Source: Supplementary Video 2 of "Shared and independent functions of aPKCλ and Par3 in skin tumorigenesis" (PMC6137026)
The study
The authors delete aPKCλ, Par3 or both in the mouse epidermis, apply the carcinogen DMBA and the tumour promoter TPA to the skin, and examine growth, cell survival and inflammation at different stages.

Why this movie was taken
Videos 1 and 2 are cited together for a cell culture test that accompanies the mouse work. Keratinocytes were transfected with oncogenic HRasV12 and exposed to TPA. The text names aPKCλ-knockout keratinocytes; the pair probably compares control with knockout cells, and Video 2 is probably the knockout, but the caption available here does not give the genotype, so this is unsure. The cells are presumably mouse. The movie is a single grey panel that looks like transmitted light; no fluorescent marker is visible, so transfected cells cannot be told apart from others. It has 113 frames. Frame interval, total duration and scale are not given, and no clock or scale bar is visible.

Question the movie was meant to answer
What happens to individual keratinocytes over time under oncogenic Ras and TPA, do they survive or die, and does this depend on aPKCλ?

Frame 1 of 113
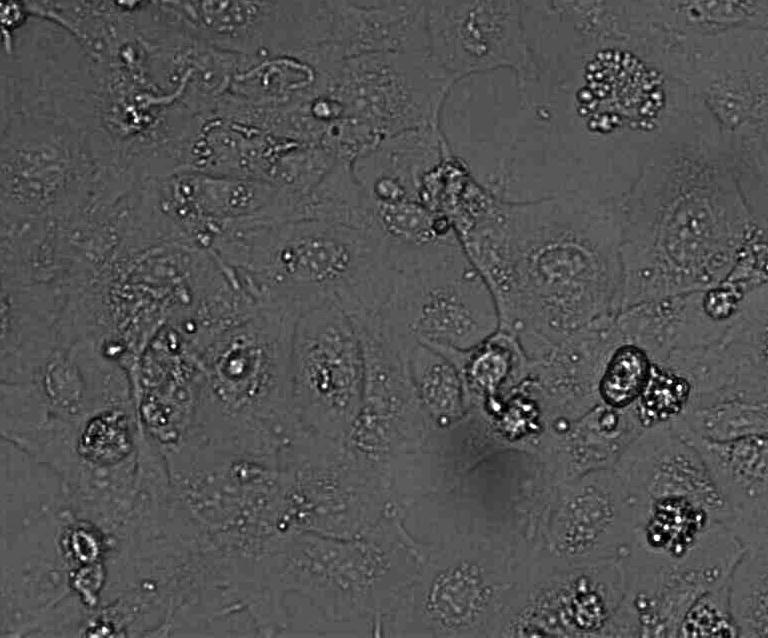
Keratinocytes, the cells that build the epidermis, grow here as a sheet attached to the dish. In skin they hold on to matrix and to each other, and both contacts feed survival signals. HRasV12 is locked in its active form and drives growth through ERK and PI3K, yet it also stresses the cell and can push it toward arrest or death. TPA mimics diacylglycerol and activates conventional and novel PKCs, but not aPKCλ, which lacks a working diacylglycerol site. The experiment therefore asks whether aPKCλ helps a cell tolerate this combined drive.

The culture is already mixed. Most keratinocytes are alive-looking, very flat and widely spread, with faint edges and granules crowded around oval nuclei. Among them, several cells have broken into tight clusters of refractile beads, the form expected of late apoptosis, so these deaths probably preceded the first frame. One smooth, compact, strongly refractile cell sits against such a cluster; it has lost its spread shape and may be dying or rounding for mitosis, which one frame cannot settle. A few cells extend long, thin processes, either protrusions or tethers left by retraction. Transfection itself can kill cells, so this starting death cannot be assigned to Ras, TPA or genotype.

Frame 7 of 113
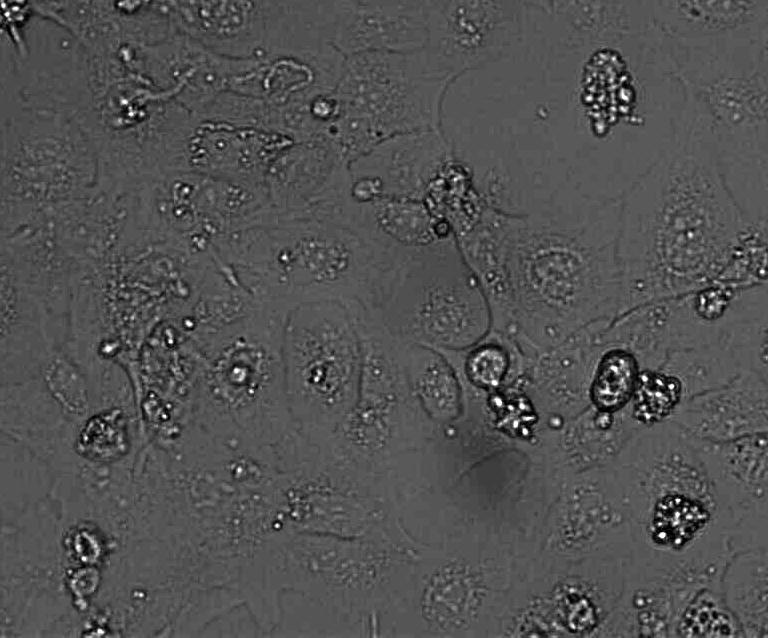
One keratinocyte is giving up its spread shape. The cell at the foot of the long curved process, next to a beaded corpse, begins with an irregular outline and a necked extension toward that corpse. It then pulls in over successive frames to a smooth sphere with a dark, refractile rim. This suggests that cortical actomyosin is tensing while matrix adhesions let go. The process still reaches the cell, so at least some of it may be a tether left by retraction. Rounding fits either mitotic entry or early death; with no blebs or division yet, the outcome is open.

The compact cell seen earlier stays rounded, neither dividing nor fragmenting. The isolated bead cluster narrows within the first few frames and then holds its new outline, more likely a loosely attached corpse tipping or repacking than a new death. Most flat neighbours remain spread, so adhesion is failing cell by cell, not across the sheet.

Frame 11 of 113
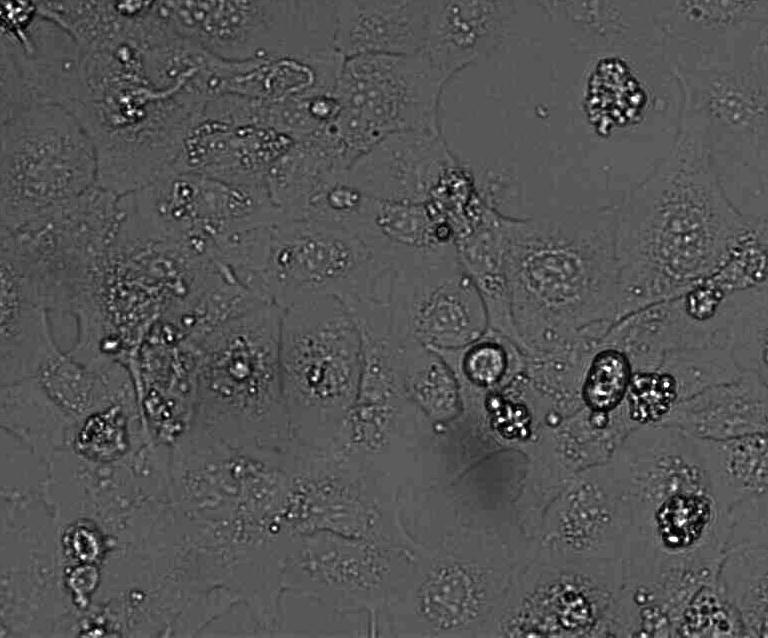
The newly rounded keratinocyte holds its sphere without progressing: its rim becomes more even and sharply refractile, but it neither blebs nor splits, and no metaphase plate can be made out. A tense actomyosin cortex with little remaining adhesion would explain this, in either mitotic arrest or early death. The older compact cell also stays rounded; without the frame interval, neither delay can be compared with a normal mitosis.

The long process loses contrast between the beaded remnant and the small bead along it, so that stretch is probably thinning or detaching. Its lower part curves on past the rounded cell along a flat neighbour's border, so my tether reading is weaker: some of it may be that neighbour's edge.

A small rounded body beside the same remnant moves away as the fine strand joining them fades, most likely a dead-cell fragment coming loose. The isolated corpse becomes rounder, probably by tipping or repacking. Flat neighbours remain spread, and I see no new clear death.

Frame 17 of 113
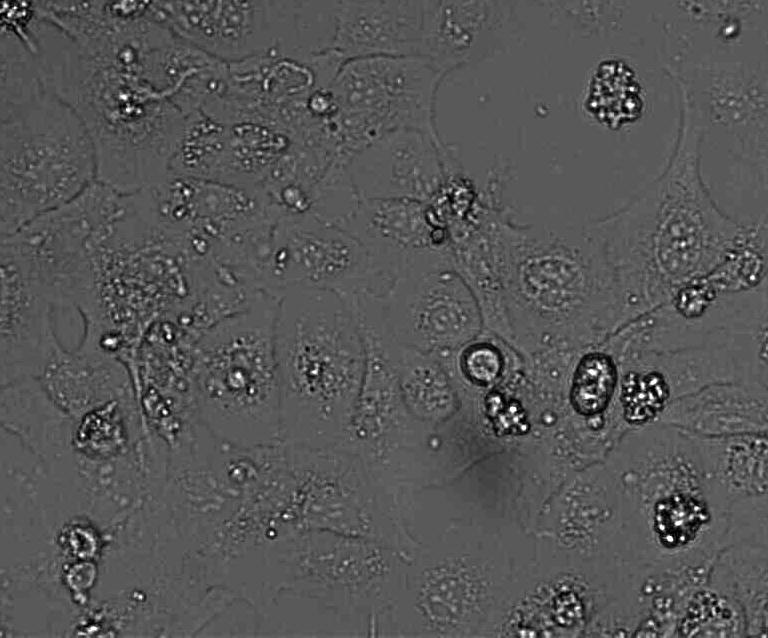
The rounded keratinocyte is still stalled: across these six frames it keeps its smooth sphere and refractile rim, without blebbing, dividing or respreading. The older compact cell also stays rounded but draws slightly away from its beaded neighbour, so the corpse was probably only touching it.

Flat cells now show clearer borders, partly perhaps from a focus shift. The curved border beside the stalled sphere reads better as a neighbour's edge, which further weakens the retraction-tether idea. Around the smooth area holding the isolated corpse, one cell has concave flanks and a long arm. Such arcs form where contractile actin pulls a free edge between adhesions, so this area is probably bare substrate.

The small rounded body that left the remnant keeps moving steadily the same way. Such directed travel fits a fragment carried by a moving cell, or a small motile cell, better than free drift; this tempers my loose-fragment reading. I see no new clear death.

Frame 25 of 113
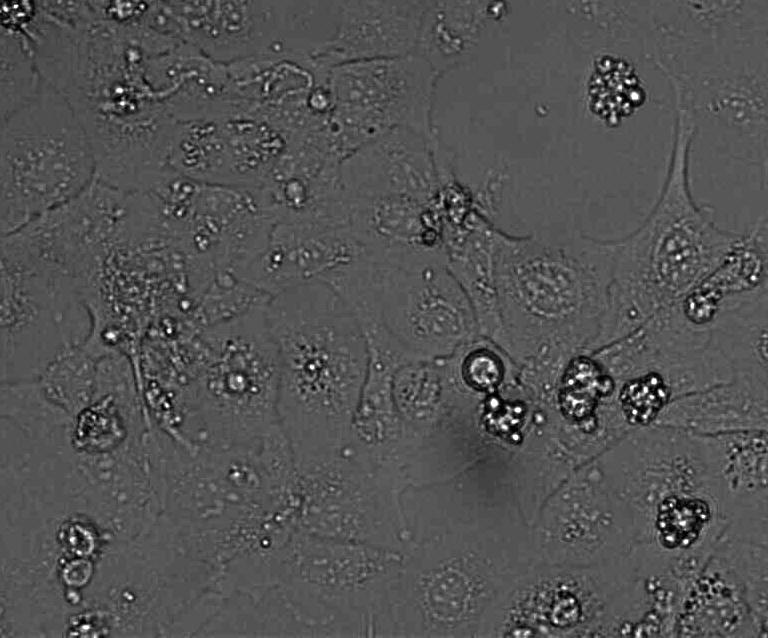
The older compact keratinocyte, rounded since the first frame, now probably enters the blebbing stage of apoptosis. It keeps its smooth oval outline for most of this interval, with only a small bud at one end that was already there. Then a bulge appears on the flank facing the beaded corpse and by the last frame has grown into a distinct lobe, while the rim turns lumpy. In apoptosis generally, caspase-3 cleaves ROCK1, locking it active; actomyosin tension then pushes cytoplasm out where membrane separates from cortex. Blebbing can also accompany cell division, but I see no furrow or daughter cells, so death is now the better reading. A long quiet phase followed by rapid deformation fits a late execution step.

The other stalled sphere stays smooth, so its fate remains open. The flat cell beside the bare area keeps its long arm, now more sharply outlined along its concave sides, so it is still anchored and probably under tension. Most flat neighbours stay spread.

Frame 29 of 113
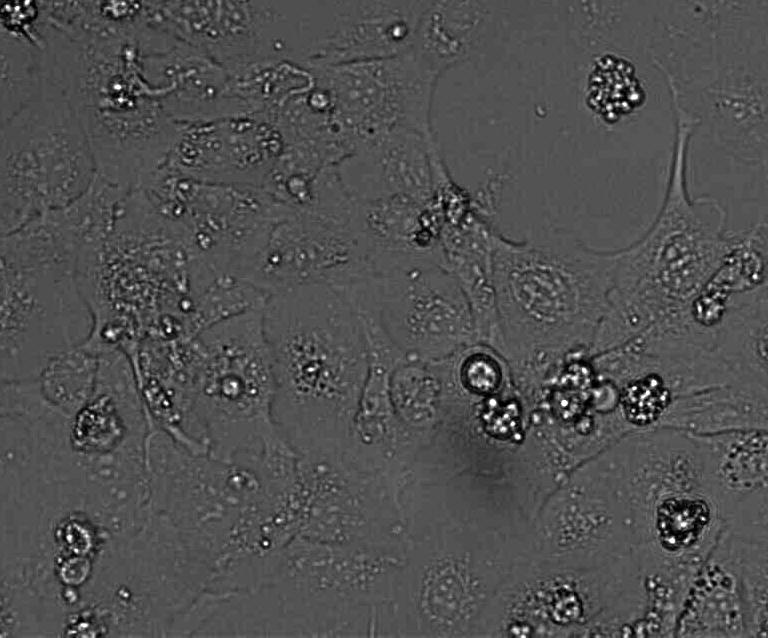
The older compact keratinocyte is now breaking down, which makes apoptosis much more likely than division. The lobe on its corpse-facing flank keeps swelling and, by the end, has become a pale, nearly clear balloon that almost reaches that corpse. The cell body meanwhile loses its firm refractile outline and separates into lumps, with small beads appearing around its other side. Contractile blebbing would explain the lumps. A bleb that turns clear as it grows probably takes up water faster than cytoplasm fills it, so the membrane may be starting to leak. Apoptotic cells that are not scavenged commonly progress to secondary necrosis, and in other cells caspase-3 cleavage of gasdermin E makes blebbing give way to just such ballooning [PMC5216131], but no dye here tests permeability.

The other stalled sphere stays smooth even though it touches a beaded corpse, so death is not visibly spreading by contact. Most flat neighbours remain spread, and the long-armed cell keeps its anchor. Death still proceeds cell by cell, and this one cannot be assigned to Ras, TPA or genotype.

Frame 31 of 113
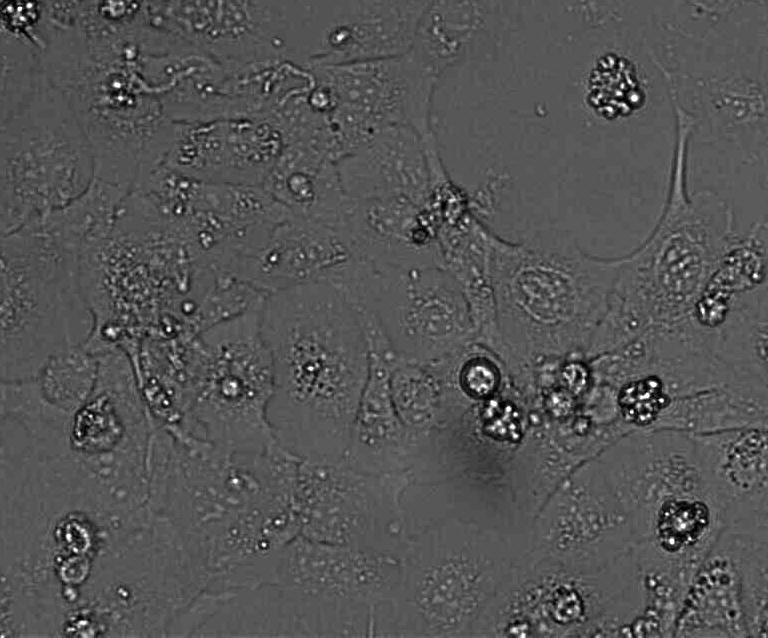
The dying keratinocyte is probably losing its membrane barrier, passing from apoptotic blebbing into secondary necrosis. Its clear balloon first swells further until it meets the neighbouring corpse, then within one frame fades to a ghost barely distinct from the medium. Transmitted-light contrast depends on refractive index, so this fading suggests that the balloon's contents have diluted or leaked out; a faint outline remains, so I cannot say that it burst. The cell body meanwhile resolves into two rounded lumps and a smaller one, all less refractile than the intact cell, as expected if cytoplasm is both being divided up and lost. After its long quiet phase, this cell has collapsed within a few frames.

The stalled sphere keeps its smooth, strongly refractile rim, so its cortex and membrane are probably intact. Beyond the bare area another small refractile body, not the one that left the remnant earlier, crosses over the flat cells by about half a rounded cell's width per frame. A fast motile cell or debris carried by slow medium flow would both explain that. Most flat neighbours stay spread.

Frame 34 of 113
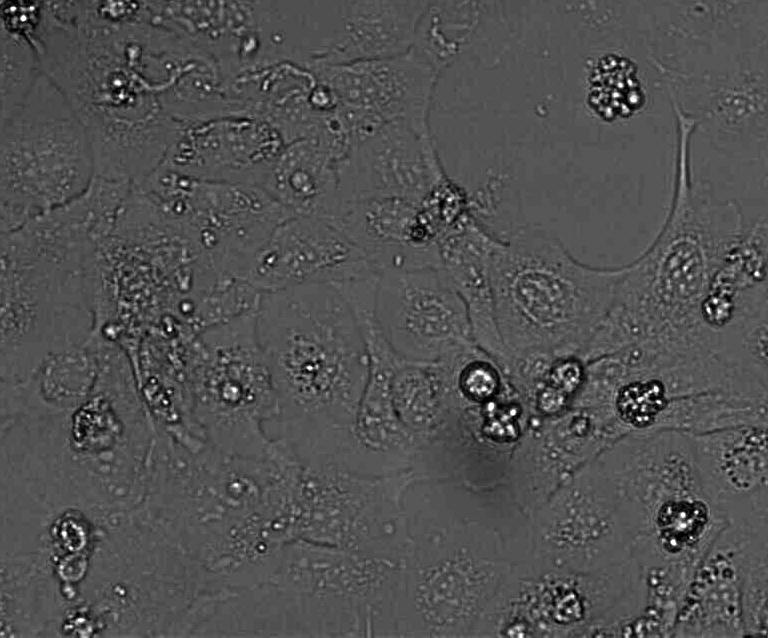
The dead keratinocyte's remains are settling after the collapse: the clear balloon can no longer be made out, and its two main lumps now sit tightly together inside a shared dark outline, with the third still apart. The loss of the balloon supports leakage or rupture. The lumps keep some refractility, so part of their contents is probably still enclosed or condensed. A thin strand still joins the upper lump to the surrounding sheet; it could be a residual attachment or a neighbour's edge.

The long-armed cell keeps its anchor while the free edge it shares with its flat neighbour retreats step by step, deepening the concave border of the bare area. Actomyosin contraction outweighing protrusion there would explain this, and shows that living cells are remodelling rather than closing the gap.

The small refractile body keeps a nearly straight course and steady pace over the flat cells. Steadiness alone does not separate a crawling cell from debris in a slow current, so its nature stays open. The stalled sphere remains smooth, its fate unresolved, and I see no new death begin.

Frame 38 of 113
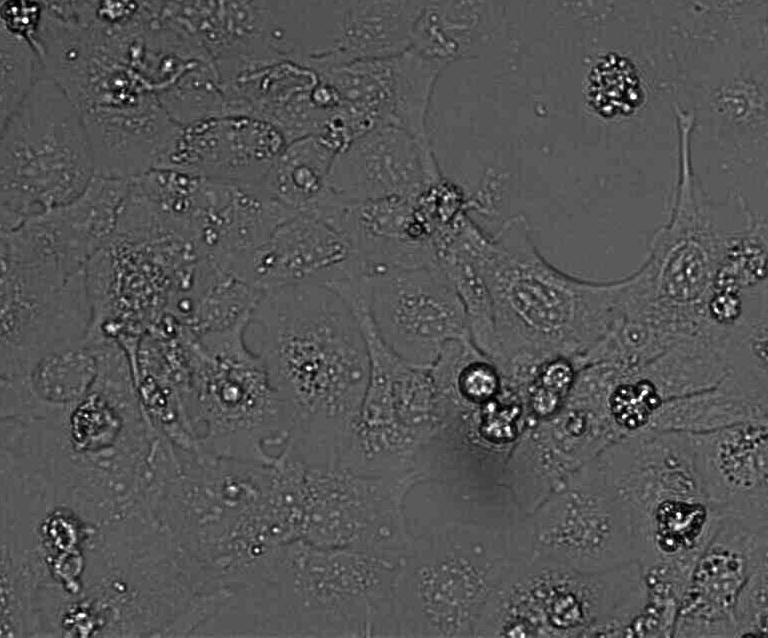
Another keratinocyte, or part of one, now starts to draw together, so a second death may be beginning. It lies in the sheet on the far side of the bare area from the long-armed cell, beside two small dark granules. Through frame 34 its cytoplasm is flat and hardly visible; from frames 35–36 granules gather next to the nearer dark one, and by 38 they form a small lumpy patch while the surrounding borders sharpen. Actomyosin contraction with loss of adhesion would explain this, in early apoptosis or in a reversible retraction.

The flat cells around the bare area also keep contracting. The concave border retreats a little further, and a small pointed projection appears at each side of it, so the edge is now partly ruffling or being held back at local adhesions. The long arm still stands; because it has not recoiled, its main anchor probably still holds. Farther into the sheet, two small concave arcs have sharpened beside the granular flat cell, suggesting that neighbours are pulling apart there too.

The stalled sphere keeps its smooth rim, so its cortex and membrane probably remain intact. The dead cell's two main lumps persist as a pair, with no sign of rapid clearance by neighbours.

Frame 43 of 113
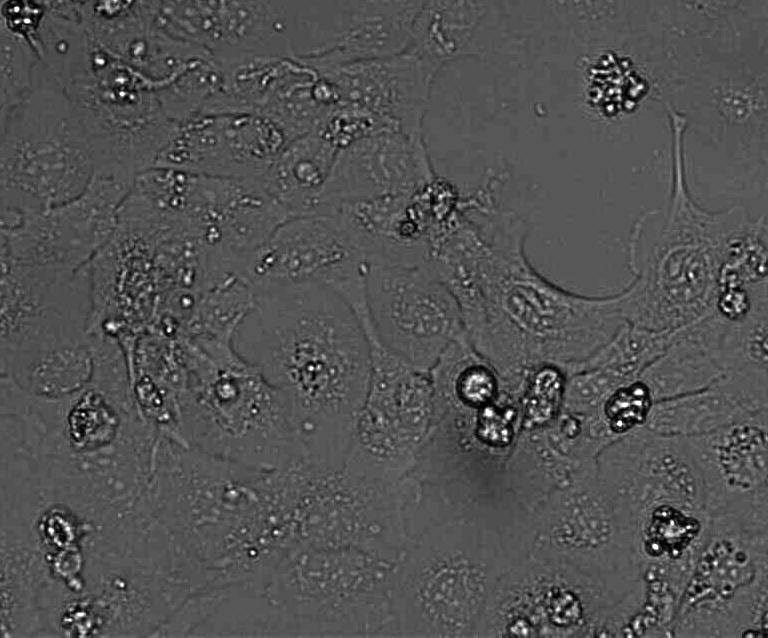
The long-armed keratinocyte is now protruding as well as pulling. From its flank beside the bare area, the small point seen earlier broadens over successive frames into a thin, curved sheet that reaches onto the open surface, while the arm stays extended. This looks like a lamellipodium, probably driven by Rac-dependent, branched actin growth. It qualifies my emphasis on contraction: cells here can still advance locally, although most of the concave border remains and the gap is not closing overall.

Across the bare area, the cell or cell portion that had begun to draw together becomes a distinct, lumpy cluster by frame 42, so its contraction is not a flicker. A living cell retracting is still possible, but apoptotic contraction with blebbing is now a fair reading.

Deeper in the sheet, the concave edge beside the granular flat cell lengthens, and borders sharpen next to the corpses. Neighbours there are probably still pulling apart, with focus perhaps adding some contrast.

The dead cell's two lumps now lie within a more continuous dark outline. Repacking is likelier than recovery, since they remain lumpy and do not respread. The stalled sphere is still smooth, neither blebbing nor dividing.

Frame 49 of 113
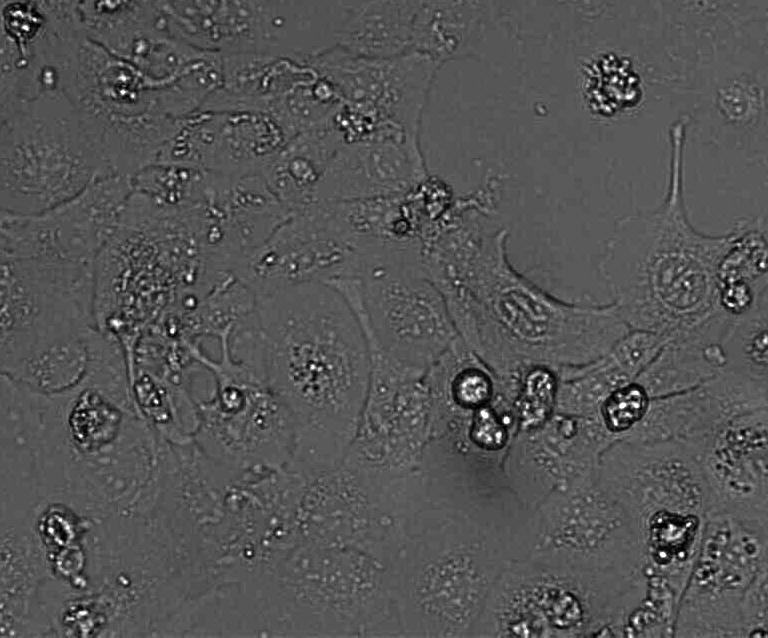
The long-armed keratinocyte now commits to spreading onto the bare surface. Its curved sheet advances steadily from the flank and flattens, while its edge fades until it is barely traceable, as expected of a very thin lamellipodium filling in the adjoining notch. At the same time the arm's flared tip narrows to a blunt end and draws back slightly. Its distal adhesion is probably weakening as the cell shifts from holding on there to protruding sideways; my earlier view that the main anchor holds is now less secure.

Elsewhere contraction still prevails. The adjacent concave border, in front of the neighbour's nucleus, keeps its taut edge, and deeper in the sheet the edge beside the granular cell narrows into a branched strand, leaving clearer spaces around it. Living cytoplasm appears to be retracting while a few adhesions hold. Across the bare area, the contracting cluster takes in both dark granules and becomes a coarse, lumpy mass with a thin flat tail of cytoplasm still attached.

The beaded remnant touching the stalled sphere compacts, leaving one small bright bead beside it, probably repacking dead material. The sphere remains smooth, so its fate is still open.

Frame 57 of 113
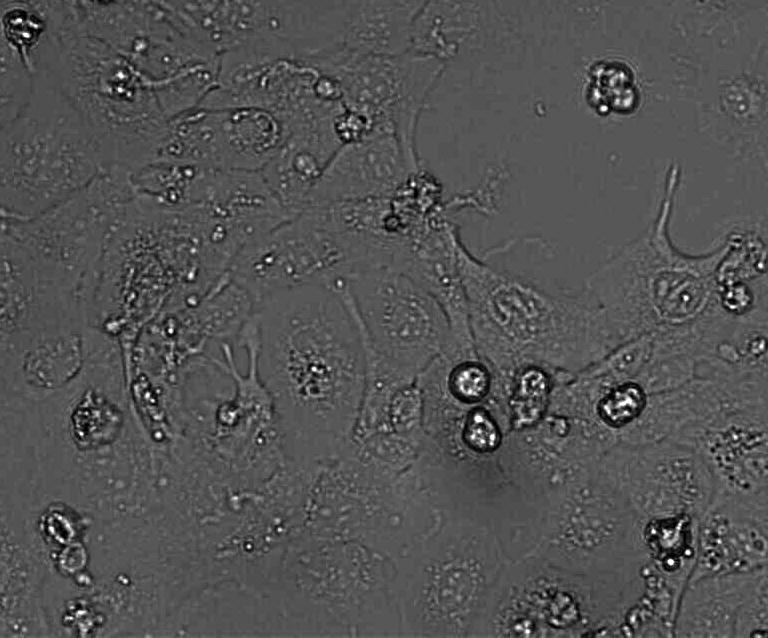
Some rounded bodies I called corpses turn out to be still changing shape. The one touching the stalled sphere draws its bright side bead in by frame 53, then smooths from a lumpy outline into a refractile teardrop. Bleb retraction in a cell that still has an intact membrane and contractile cortex would explain this, so calling it a dead remnant was premature; passive fusion of fragments is the alternative. The isolated body on the bare surface exchanges its many fine beads for fewer, larger lobes, either by blebs merging or by swelling as its membrane fails. The contracting cluster across the bare area goes the opposite way to the flat cells: by frames 53–57 it has rounded into a compact, lumpy ball with a darker rim, so a cell or large cell portion has now detached from most of its footing, and it may be dying.

The long-armed keratinocyte loses its distal hold: the arm's tip draws in and its base moves back with the cell, so the adhesion is sliding or releasing rather than snapping. Its neighbour's taut concave edge fades along much of its length to a faint margin with a fine curved strand, probably as thin protrusion replaces contraction. The stalled sphere stays smooth.

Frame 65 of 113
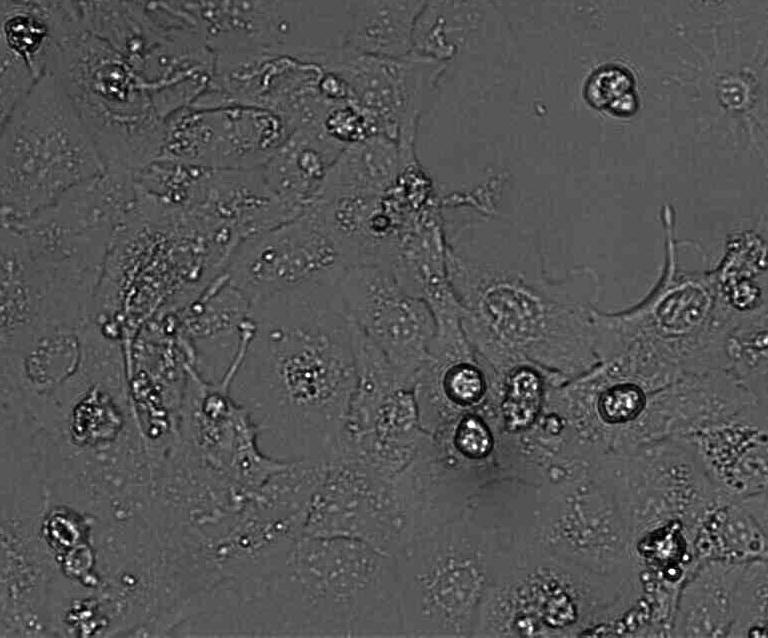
Retraction now dominates in the long-armed keratinocyte. Its arm shortens toward the body and thins to a filament with a swollen tip, while the edge at its base, on the side away from the beaded body, draws into a deep, taut arc. Actomyosin tension is probably pulling cytoplasm out faster than the last adhesions release, leaving a retraction fibre; the lamellipodial advance has not been sustained. A branched cell deeper in the sheet does the same, its broad prong reduced to a knobbed strand. At the far side of the bare area, a flat cell becomes more compact around its nucleus with fine radiating lines, perhaps retraction fibres as it starts to round.

The isolated body merges its lobes into one large smooth sphere with small buds, and a compact body beyond the dead pair also loses its lumpy outline. Bleb retraction or osmotic swelling could explain either, so smoothing alone does not show recovery. The cluster that rounded across the bare area stays compact but rearranges its lumps into beads and does not respread, as continued blebbing would produce. The stalled sphere and its teardrop partner persist.

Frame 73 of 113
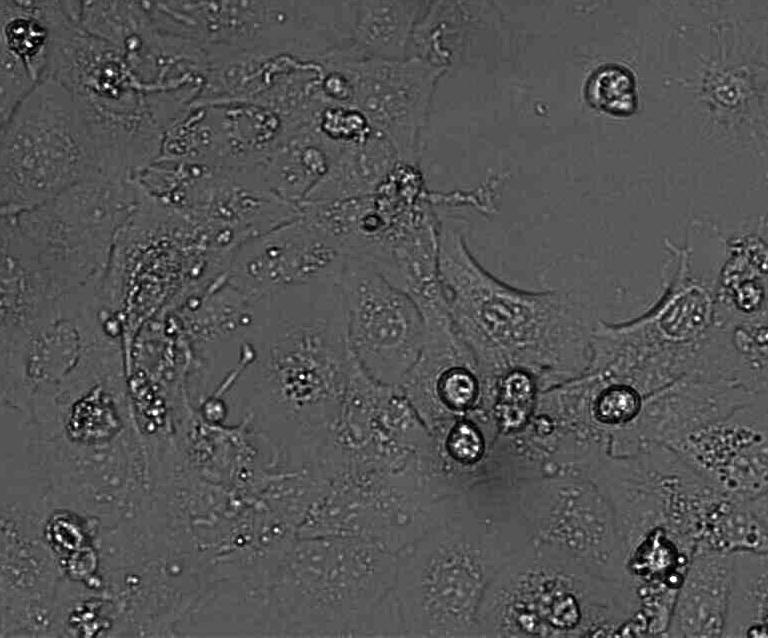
Contraction spreads from the long-armed keratinocyte to its neighbour. That flat cell's faint margin on the bare area is replaced, from about frame 69, by a smooth, taut arc that deepens to the current frame, while its body gains contrast, as expected if retracting cytoplasm thickens. Its earlier thin protrusion therefore did not last. An actin cable contracting between a few remaining adhesions would explain the arc, and the bare area widens here.

The long arm loses its swollen tip by frame 69 and draws in to a short, frayed stub on a broader base by 73. Its distal adhesion has apparently let go, yet the cell stays flat with a clear oval nucleus, so losing this anchor has not triggered rounding. Deeper in the sheet, the knobbed strand thins and the taut edge at its base fades, probably as tension there relaxes.

The cluster across the bare area turns strongly refractile and splits into lobes with small beads at its edge. With its earlier contraction and no respreading, apoptotic blebbing is now the better reading for it. The far cell with radiating lines also stays flat, weakening my suggestion that it was starting to round. The stalled sphere persists.

